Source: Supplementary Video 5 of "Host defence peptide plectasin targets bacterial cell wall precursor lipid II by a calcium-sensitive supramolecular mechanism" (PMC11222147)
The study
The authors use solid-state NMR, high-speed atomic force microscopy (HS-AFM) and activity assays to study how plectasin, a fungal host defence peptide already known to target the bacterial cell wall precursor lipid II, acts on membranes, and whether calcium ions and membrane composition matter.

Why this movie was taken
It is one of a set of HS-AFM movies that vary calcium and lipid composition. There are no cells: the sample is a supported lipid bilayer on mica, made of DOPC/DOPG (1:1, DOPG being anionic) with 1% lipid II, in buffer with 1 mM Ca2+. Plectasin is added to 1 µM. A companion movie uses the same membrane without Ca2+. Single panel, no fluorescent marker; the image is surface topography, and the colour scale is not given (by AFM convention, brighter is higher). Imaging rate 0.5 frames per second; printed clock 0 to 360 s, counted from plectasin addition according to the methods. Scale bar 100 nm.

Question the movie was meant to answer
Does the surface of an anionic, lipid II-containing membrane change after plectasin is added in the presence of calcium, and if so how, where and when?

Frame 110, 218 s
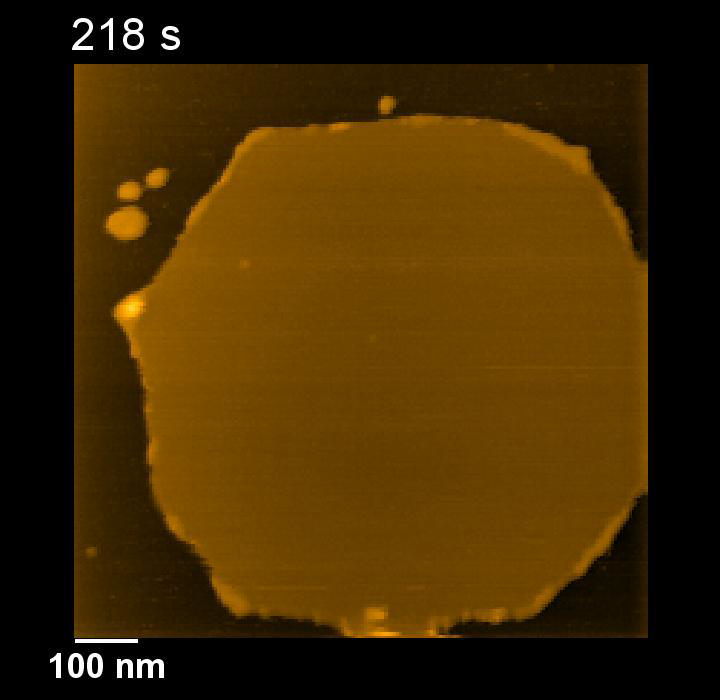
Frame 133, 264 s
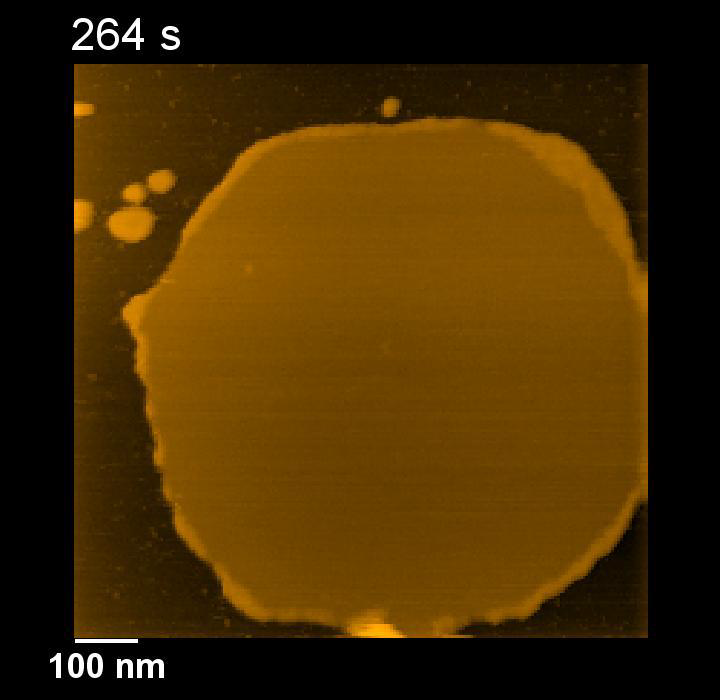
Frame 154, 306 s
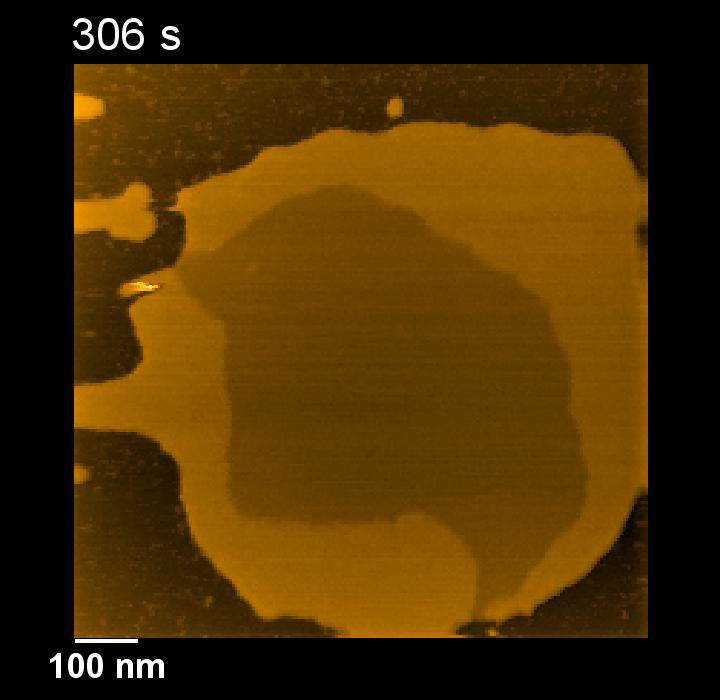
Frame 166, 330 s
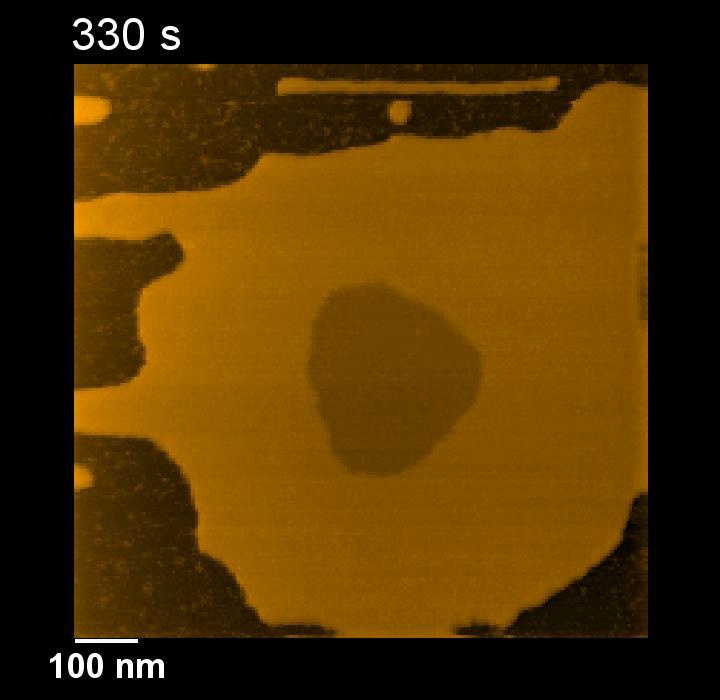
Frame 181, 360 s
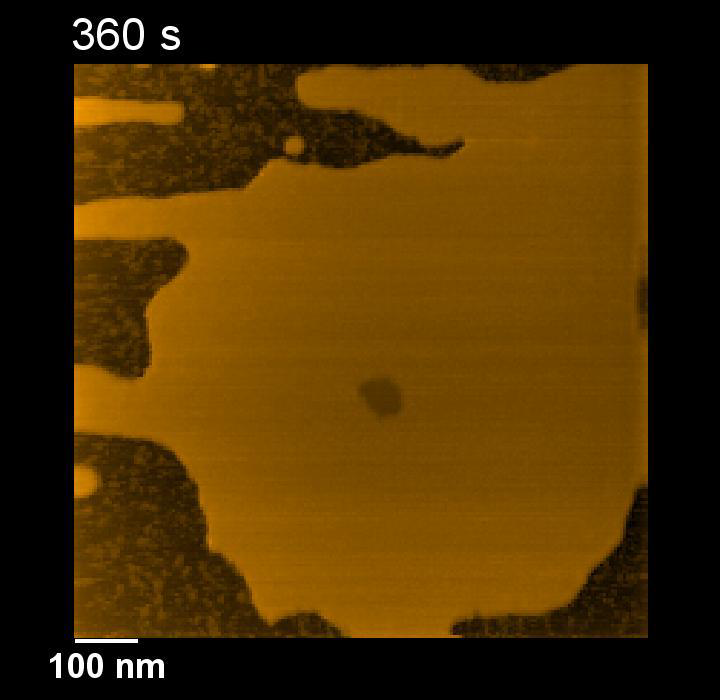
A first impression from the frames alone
The raised phase might be the bilayer lifted by peptide entering from the edge between membrane and mica. Frames: raised zones start only at rims and move inward with one apparently uniform step. The outline grows little up to 306 s, no island starts in the interior, and the mica becomes granular as the fronts accelerate. The notes assume assembly on the exposed face, but height alone cannot separate that from material wedged underneath. Inference: entry under the sheet from its edge would explain the edge-only origin, the uniform step, conversion beyond what 1% lipid II seems able to pack, and a slowly closing last island. Against it, related movies described in the summary show interior patches, and the remnant is not visible on top after being overrun.

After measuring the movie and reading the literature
Antibiotic layer covers the membrane from its edges
A uniform raised layer does spread inward from the edges of the membrane patch, as already published, but whether it lies on top or underneath is not settled in this movie; indirect evidence from sister movies and the paper's controls favours a peptide sheet on top.

What was not tested comes first: nothing here measures directly whether the layer in the calcium movie lies above or below the bilayer. No force curves exist, and the best indirect test could be run only in the calcium-free companion.

What is seen: one patch on mica is given plectasin with calcium. From about 250 s a higher phase appears at its rims and sweeps inward with one step. The low area falls from 0.517 to 0.0047 um2; fronts speed up from 1.8 to about 8.7 nm/s, then stall at 0.3 nm/s around a remnant of 39 nm radius. The outline barely changes up to 330 s. The step is about a third of the bilayer height, near 1.7 nm if the bilayer is 5 nm. Mica roughens early in one of two windows.

The first reader proposed peptide creeping underneath. Fixed blobs in the calcium-free movie serve as landmarks: a layer on top buries their base, whereas a lifted bilayer should carry them up unchanged. Of four blobs tested, two show clean burial (600 to 456 pixels, 428 predicted; 670 to 509, 508 predicted), one agrees noisily and one is intermediate. Three others were followed without the full test: two show no burial-sized drop and one falls late. In the main movie the one usable dot is levelled when the front passes. All these landmarks may be anchored to mica, and then they would not rise in either case.

Other evidence favours the top. The calcium-free layer has changing fibril-like texture. Interior islands form in calcium-containing DOPC and, at 300 nM, in this same mixture, so a visible edge is favoured but not required. Two lipid II-free controls with open edges stay flat, and H16A gives no layer. The lipid II controls exclude a simple wedge, not one using lower-leaflet lipid II.

The source paper already reports edge-to-centre growth of an approximately 2 nm sheet on top of the membrane and shows this movie in Fig 4g. The NZ2114 paper describes the same kind of layer; teixobactin sheets start on top and later sink.

Conclusion: the observation is confirmed and already published. The underside reading is not supported, at about 6%, but not excluded for the smooth calcium layer. Left as new are only the kinetics and the landmark check. Why edges come first, why the last island stalls and how 1% lipid II supports complete cover are open.

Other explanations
1. Peptide wedged between bilayer and mica from the edge (the reader's idea), about 6%. For: edge-first origin, uniform step, unchanged outline, dot not visible after coverage (also expected for a mica-anchored bump), two blobs without a burial-sized drop. Against: interior islands in the same mixture at a lower dose, lipid II dependence with edges present, texture in the Ca2+-free layer, 2 of 4 tested landmarks cleanly buried rather than lifted. 
2. Layers on both faces, or insertion that thickens the bilayer, about 5%. For: the paper's NMR shows membrane anchoring and altered lipid dynamics. Against: flat total area and a step near the reported 2 nm. 
3. Instrument, flattening or colour-scale artefact, under 1%: the step is present within single frames with sharp fronts moving over many frames. 
4. Lipid domains made by Ca2+ without peptide assembly, under 1%: the patch stays flat for minutes in this movie and H16A gives no layer. The lipid II-free panels do not state their Ca2+ level in the caption, so they do not test this.

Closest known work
PMC11222147 (source, opened): nearest; edge-in growth, about 2 nm step, lipid II dependence, placed on top from topography; the passages read do not test the underside. Left as new here: only front kinetics, the stall and the landmark check. 
PMC13139365 (NZ2114, opened by passages): same lipids, lipid II and Ca2+; says its layer is indistinguishable from plectasin's and on the membrane surface; differs in peptide. 
PMC9365693 (teixobactin, opened by passages): lipid II-dependent fibrils of 0.8 nm on top that later descend and thin the bilayer; differs by sinking. 
Searches for peptide lifting a supported bilayer gave no matching title or opening; not opened.

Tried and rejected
First two segmentations failed once the raised phase dominated (late frames of); replaced by a local-background island fit. A second dot was mislocated. An automatic list of 131 Video 4 maxima mixed holes and rims and was dropped. Eight positions were then followed: h was off target and saturated, a-g are reported, and a, c, d, e got the full test because they are better isolated; f, g and b do not support the clean drop and are reported as such. Blob peaks saturate the red channel, so cross-sections at unsaturated levels were compared.

